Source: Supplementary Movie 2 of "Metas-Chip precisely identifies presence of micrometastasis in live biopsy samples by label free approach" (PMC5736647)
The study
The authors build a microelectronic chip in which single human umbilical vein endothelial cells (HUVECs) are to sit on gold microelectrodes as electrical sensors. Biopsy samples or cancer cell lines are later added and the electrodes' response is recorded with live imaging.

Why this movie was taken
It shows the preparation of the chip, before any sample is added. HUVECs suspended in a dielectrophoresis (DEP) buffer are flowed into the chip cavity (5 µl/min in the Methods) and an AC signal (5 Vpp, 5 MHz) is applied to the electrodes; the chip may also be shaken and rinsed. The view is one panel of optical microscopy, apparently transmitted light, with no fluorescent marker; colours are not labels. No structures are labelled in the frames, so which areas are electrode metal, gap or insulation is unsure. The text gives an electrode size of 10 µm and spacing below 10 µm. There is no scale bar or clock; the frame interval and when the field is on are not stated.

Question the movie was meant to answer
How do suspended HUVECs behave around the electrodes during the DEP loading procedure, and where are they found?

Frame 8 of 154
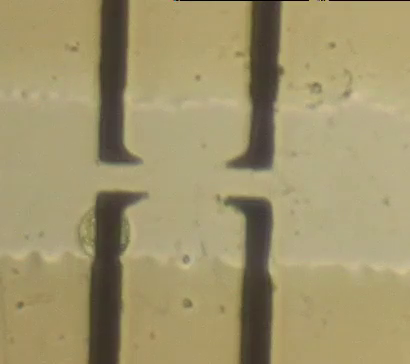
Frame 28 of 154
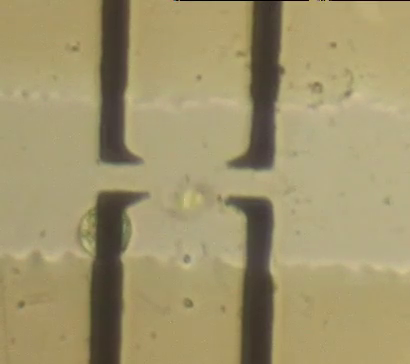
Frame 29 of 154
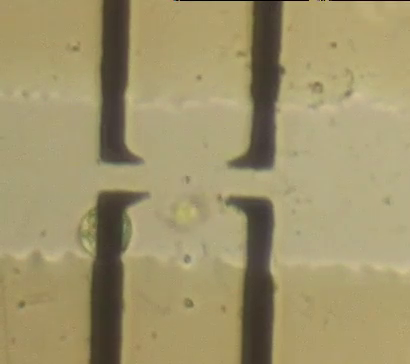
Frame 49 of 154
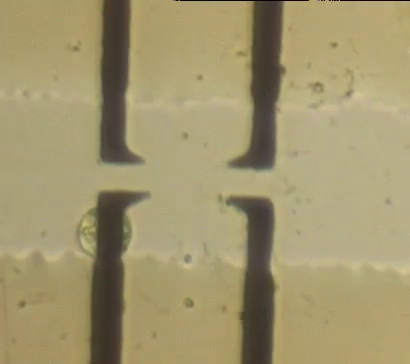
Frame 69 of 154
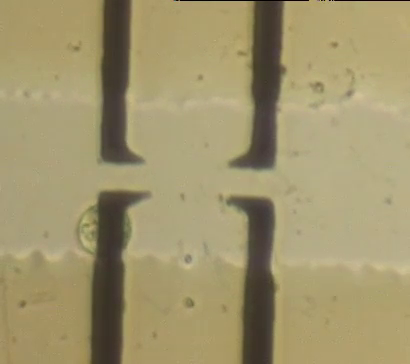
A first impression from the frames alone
All three captured cells overlap or nearly touch the apparent insulation border, and none reaches the flared tips or gaps. Frames show that the first cell's rear edge lies at or just inside the border, the second sits just inside it, and the third straddles it. Tips and gaps, where the strongest field is expected, stay empty. Established: positive DEP draws polarizable cells to field maxima, and an insulator edge over metal can itself concentrate field. Inference: the insulation step may be the real trap, by field concentration, a physical ledge or a stickier surface, so the window edge and not the electrode gap would set where the sensor cell sits. This matters for a device meant to sense one cell at a defined place.

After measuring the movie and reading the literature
Captured sensor cells stop short of electrode tips
Three of three vessel-lining cells landing on a chip's electrodes stopped on exposed metal between the edge of the probable insulating coat and the electrode tips, but only one clearly sits right at that edge and all three arrived from that side, so the movie cannot show that the edge traps them.

What the movie cannot test comes first: no field-off control, no moved border, no captured cell arriving over the gap, and no second movie with electrodes (0 of 5 opened). The cause of the resting places is therefore untested.

What is seen: three rounded endothelial cells land one after another on dark electrode arms crossing a paler band, probably a window in an insulating coat. After drift correction, 3 of 3 rest on the bare arm and none covers a tip or gap. The claim that all three hug the border is weaker. Cell 2 clearly does (rear edge within about 2 px, 1 µm). Cell 3 lies near a border so diffuse that its rear edge may be 15 px inside or slightly across. Cell 1 is close to mid-arm, 4-10 px inside, and so large that its front is level with the flare base.

All three crossed the border before docking, two from below and one from above. Cells 2 and 3 took longer steps as they neared the arms, then stopped; cell 2 was also settling into focus. Outlines hardly moved afterwards. The simplest reading is attraction to exposed metal and arrest on first contact, which favours the border side without a special trap. Attraction by the field and arrest by adhesion are inferred.

A border trap stays open. In a rough field model with assumed coat and borders, driving left against right arms puts the maximum just inside the border and leaves the tips weak, near where cells 2 and 3 rest but not cell 1. Driving upper against lower arms gives a steep rise at the border and then a further rise to the tips. The Methods read do not say which was used.

The paper prints stills of this sequence as Fig. 1c and says only that cells are trapped at the field maximum on the sensing region. Hours later, spread cells in Figs 2 and 3 and Supplementary Figs 1 and 2 lie at varied places, including near tips and gaps, so the docking site need not fix the sensing site.

The nearest opened paper, PMC10565505, already uses photoresist openings to define single-cell DEP sites. What would be new is a preference for the opening's border over facing tips; one clear and one probable cell do not establish it.

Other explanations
(a) Insulation edge as a true local trap (field, ledge or sticky edge), about 30%. For: cell 2 at the border, cell 3 near it. Refined 3D field model (1.5 µm grid, ASSUMED insulator 0.5 or 1.5 µm and borders at rows 100 and 260): with left driven against right, the field squared, averaged over a cell on the arm axis, peaks just inside the border (row 250 lower left, 250-256 lower right, 108 upper left) and is only 0.49-0.68 of the peak at the tips. Observed centres are 228, 247 and 115-117, so cells 2 and 3 fall near the peaks; cell 1 does not (about 0.9 of peak). Against: with upper driven against lower, there is a steep rise on crossing the border (for example 0.28 to 0.47 of the tip value, lower left) and then a monotonic rise to the tips, apart from a negligible bump on the upper arm (0.53 to 0.52). Wiring, coat thickness and off-axis positions are untested. n=3, post hoc. The earlier coarse model put the best left/right sites on covered metal; it counted voxels within the film, so I rely on a check.
(b) Settling, shaking or flow plus sticking, without DEP, about 15%. For: Methods mention shaking; cell 2 settles into focus; field timing unknown. Against: late speeding up toward arms from both sides.
(c) Chance as sole cause, about 5%. Cells 12-20 µm long on a 26-27 µm arm must often lie within a few µm of its border.

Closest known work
Nearest opened: PMC10565505: single-cell DEP on electrodes under photoresist openings; the opening defines the metal area in the field and about 4 µm deep wells help hold cells against flow. Same: an insulator window defines the DEP site, and its depth can retain a cell. Differs: round wells, counter-plate, no long bare arm with facing tips. Left as possibly new: a resting place nearer the border than the tips, seen clearly in 1 cell and probably in 2. PMC7570220 (opened): insulator over parts of electrodes weakens the field and shapes paths; negative DEP, no docking. PMC4029698 (abstract only): smaller particles collect at the edge of dot electrodes by positive DEP. PMC13077101 (abstract only): electrode geometry governs trapping. Six searches gave no paper reporting a border preference over facing tips. Albrecht 2006 and Ho 2006, cited by the source for the method, were not opened.

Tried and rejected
Drift as a cause: rejected. One steady flow pushing cells against a step: not favoured, as they move inward from both sides. The ragged falling object of frames 26-41 as proof that the gap does not trap: rejected; it may be debris, is out of focus at first and lies well away from the tips. First ellipse fit of cell 1: hit its search limit, so refitted. Common-drive field run: discarded, no ground. Coarse field model: superseded by a check. My earlier statement that cells 2 and 3 both lie within about 1 µm of the border: withdrawn for cell 3, whose border is uncertain by about 8 px.

